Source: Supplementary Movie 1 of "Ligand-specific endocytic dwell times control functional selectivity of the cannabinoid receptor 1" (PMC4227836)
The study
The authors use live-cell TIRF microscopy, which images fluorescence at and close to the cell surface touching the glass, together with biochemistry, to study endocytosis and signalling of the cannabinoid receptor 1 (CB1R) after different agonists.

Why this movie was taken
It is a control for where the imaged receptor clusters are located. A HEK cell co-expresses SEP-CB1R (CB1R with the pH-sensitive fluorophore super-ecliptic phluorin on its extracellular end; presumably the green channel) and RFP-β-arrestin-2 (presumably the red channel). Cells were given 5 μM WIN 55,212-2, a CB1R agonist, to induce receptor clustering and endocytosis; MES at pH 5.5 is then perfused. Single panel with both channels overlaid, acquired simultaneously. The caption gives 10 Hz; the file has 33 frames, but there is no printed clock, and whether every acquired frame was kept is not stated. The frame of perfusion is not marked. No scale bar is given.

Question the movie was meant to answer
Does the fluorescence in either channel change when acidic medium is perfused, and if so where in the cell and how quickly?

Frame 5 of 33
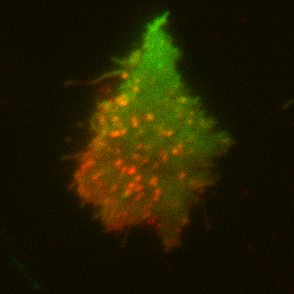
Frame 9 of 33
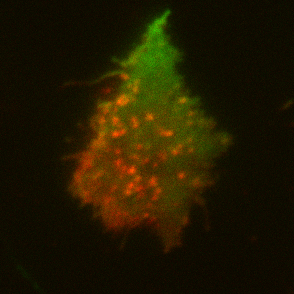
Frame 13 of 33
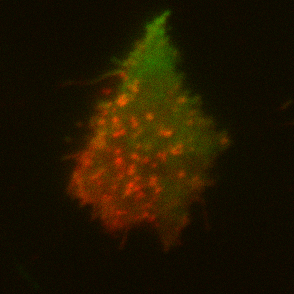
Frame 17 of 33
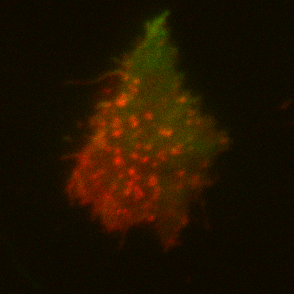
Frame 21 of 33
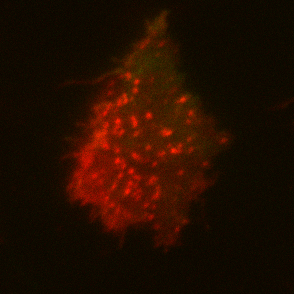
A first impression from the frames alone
Large SEP-only flare with a halo interrupts the quench at the tapered tip. In frame 14 a patch at the base of the tip brightens sharply in SEP-CB1R while the rest of the cell keeps dimming; it spreads and fades over the next two to three frames, and arrestin does not rise with it. SEP-tagged receptors are known to give such bursts when a carrier fuses and spills receptor into the membrane. The patch is large for one vesicle, so I infer a big carrier, several fusions together, a membrane fold touching the glass, or a brief local return toward neutral pH. Receptor insertion during agonist exposure, while the surface is partly acidified, is not explained by the background.

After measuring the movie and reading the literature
Receptor flash at cell tip during acid wash
While an acid wash was dimming a receptor's fluorescent tag on one cell, a single patch at the cell's pointed end brightened and faded over about four frames without a matching rise in arrestin; delivery of receptors from inside the cell is the likeliest cause but was not tested.

Acid perfusion should only dim a pH-sensitive tag on the cell surface. In this one cell there is one clear exception: at the neck of the tapered tip, core SEP-CB1R rises from 98 to 157 in frame 14 and fades by frame 18. It is the strongest local jump in the film, and the competing high values in the null come from another flash at frame 18. Saturation, duplicated frames and drift do not explain it. Arrestin does not rise (0.96 in the core). SEP rises in a graded way to about 16 px and keeps dimming beyond about 20 px.

What caused it is not shown. The test that fusion most needs is lateral spread with conserved signal. I ran it and it came out weak: spreading fits only slightly better than fading in place (MSE 0.0215 against 0.0224 in frame 15; 0.0304 against 0.0346 in frame 16), and a third of the excess is lost in the first frame. Quenching and an uncertain frame interval blur this test. The first reader's 'spreads' is thus unproven. A membrane dye, a pH-insensitive receptor tag, a fusion blocker and a faster recording with a known clock are absent.

Carrier exocytosis remains the likeliest cause, about 50%, for the one-frame SEP-only onset and decay, which resemble SEP-receptor exocytosis described in neurons (PMC4217495). The movie's other events help little: of four smaller flashes only one widens, and its signal grows. A fold or ruffle is a serious rival, about 30%: the adjacent margin bulges around frames 13-14 in both channels and stays out, although arrestin fails to rise with the flare. A pH eddy at the neck, about 10%, is disfavoured by the compact centre but not excluded, because dimming is uneven across the cell.

The large apparent size may be partly an effect of sampling: the caption's 10 Hz conflicts with a kymograph of this cell spanning about 77 s, a trace spanning about 33 s, and Methods giving 3 s.

The source paper uses the cell for quenching only; Supplementary Fig. 1 and Figs 1, 3 and 4 do not show the flare. The acid bar on its kymograph starts near frame 13, but SEP falls from frame 1 and smaller flashes precede it, so a causal link to acid is untested. Movie 2, without acid, has no flare of this size (0 of 1). In sum: a real, single SEP-only flash, probably of a known kind, cause undetermined.

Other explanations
1. Receptor-rich membrane fold or ruffle entering the evanescent field: about 30%. For: margin bulge in both channels; tip red sum up about 10% in frame 13; core SEP dips in frame 13 before the jump; fading in place fits almost as well as spreading. Against: arrestin does not rise with the flare (0.96 against SEP 1.56); the bulge stays while the flare goes. No membrane dye, so not excluded.
2. Brief local return toward neutral pH: about 10%. For: dimming is uneven (tip/body SEP ratio 1792 to 2065 over frames 1-12, then about 1500 by frame 21), and SEP rises smoothly out to about 16 px. Against: centre of the rise is compact, and tip membrane beyond about 20 px keeps dimming. An eddy confined to the narrow neck is not excluded.
3. Green debris landing: about 5%; not formally excluded.
4. Saturation, splice, registration or global focus artefact: under 5%.

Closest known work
Nearest: PMC4217495 (opened, keyword passages). SEP-tagged receptor exocytosis in neurons, rise <0.3 s, decay about 2 s, spots larger and more diffuse than endocytic ones. Same: probe, TIRF, abrupt rise and fade. Differs: neurons, other receptors, no acid. Left as new if the reading holds: one unusually large SEP-CB1R event in a HEK cell during acid quench; no new mechanism.
PMC5525284 (opened): pHluorin-TfR fusion modelled as release plus diffusion. The signature it models is only weakly present here.
PMC2794868 (opened): TIRF of pHluorin-GluR-A during pH 5.4 perfusion; concerns the unquenched fraction in passages read.
PMC6491034 (opened): CB1R surface trafficking; no single-fusion imaging in passages read.
PMC2695798 unavailable. PMC4571095 seen only as a search result.

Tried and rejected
- Spreading as proof of fusion: spread barely beats fading in place at frame 15 and only modestly at frame 16; integral is lost.
- Smaller flashes as repeats of the same form: only 1 of 4 widens, with a growing integral and moving centre. Withdrawn as strong support.
- My earlier statement that immediate neighbours keep dimming: wrong; rings out to about 16 px rise.
- Frame 20 flash as an independent event: coincides with the global SEP drop, so uncertain.
- Diffusion coefficient: not claimed; interval, pixel size and baseline uncertain.
- Halo: follows the core, uninformative.
- Movie 2 puff count: detector hits unvalidated.
- Searches for CB1R fusion bursts and acid-triggered exocytosis found no match; titles and abstracts of open papers only.

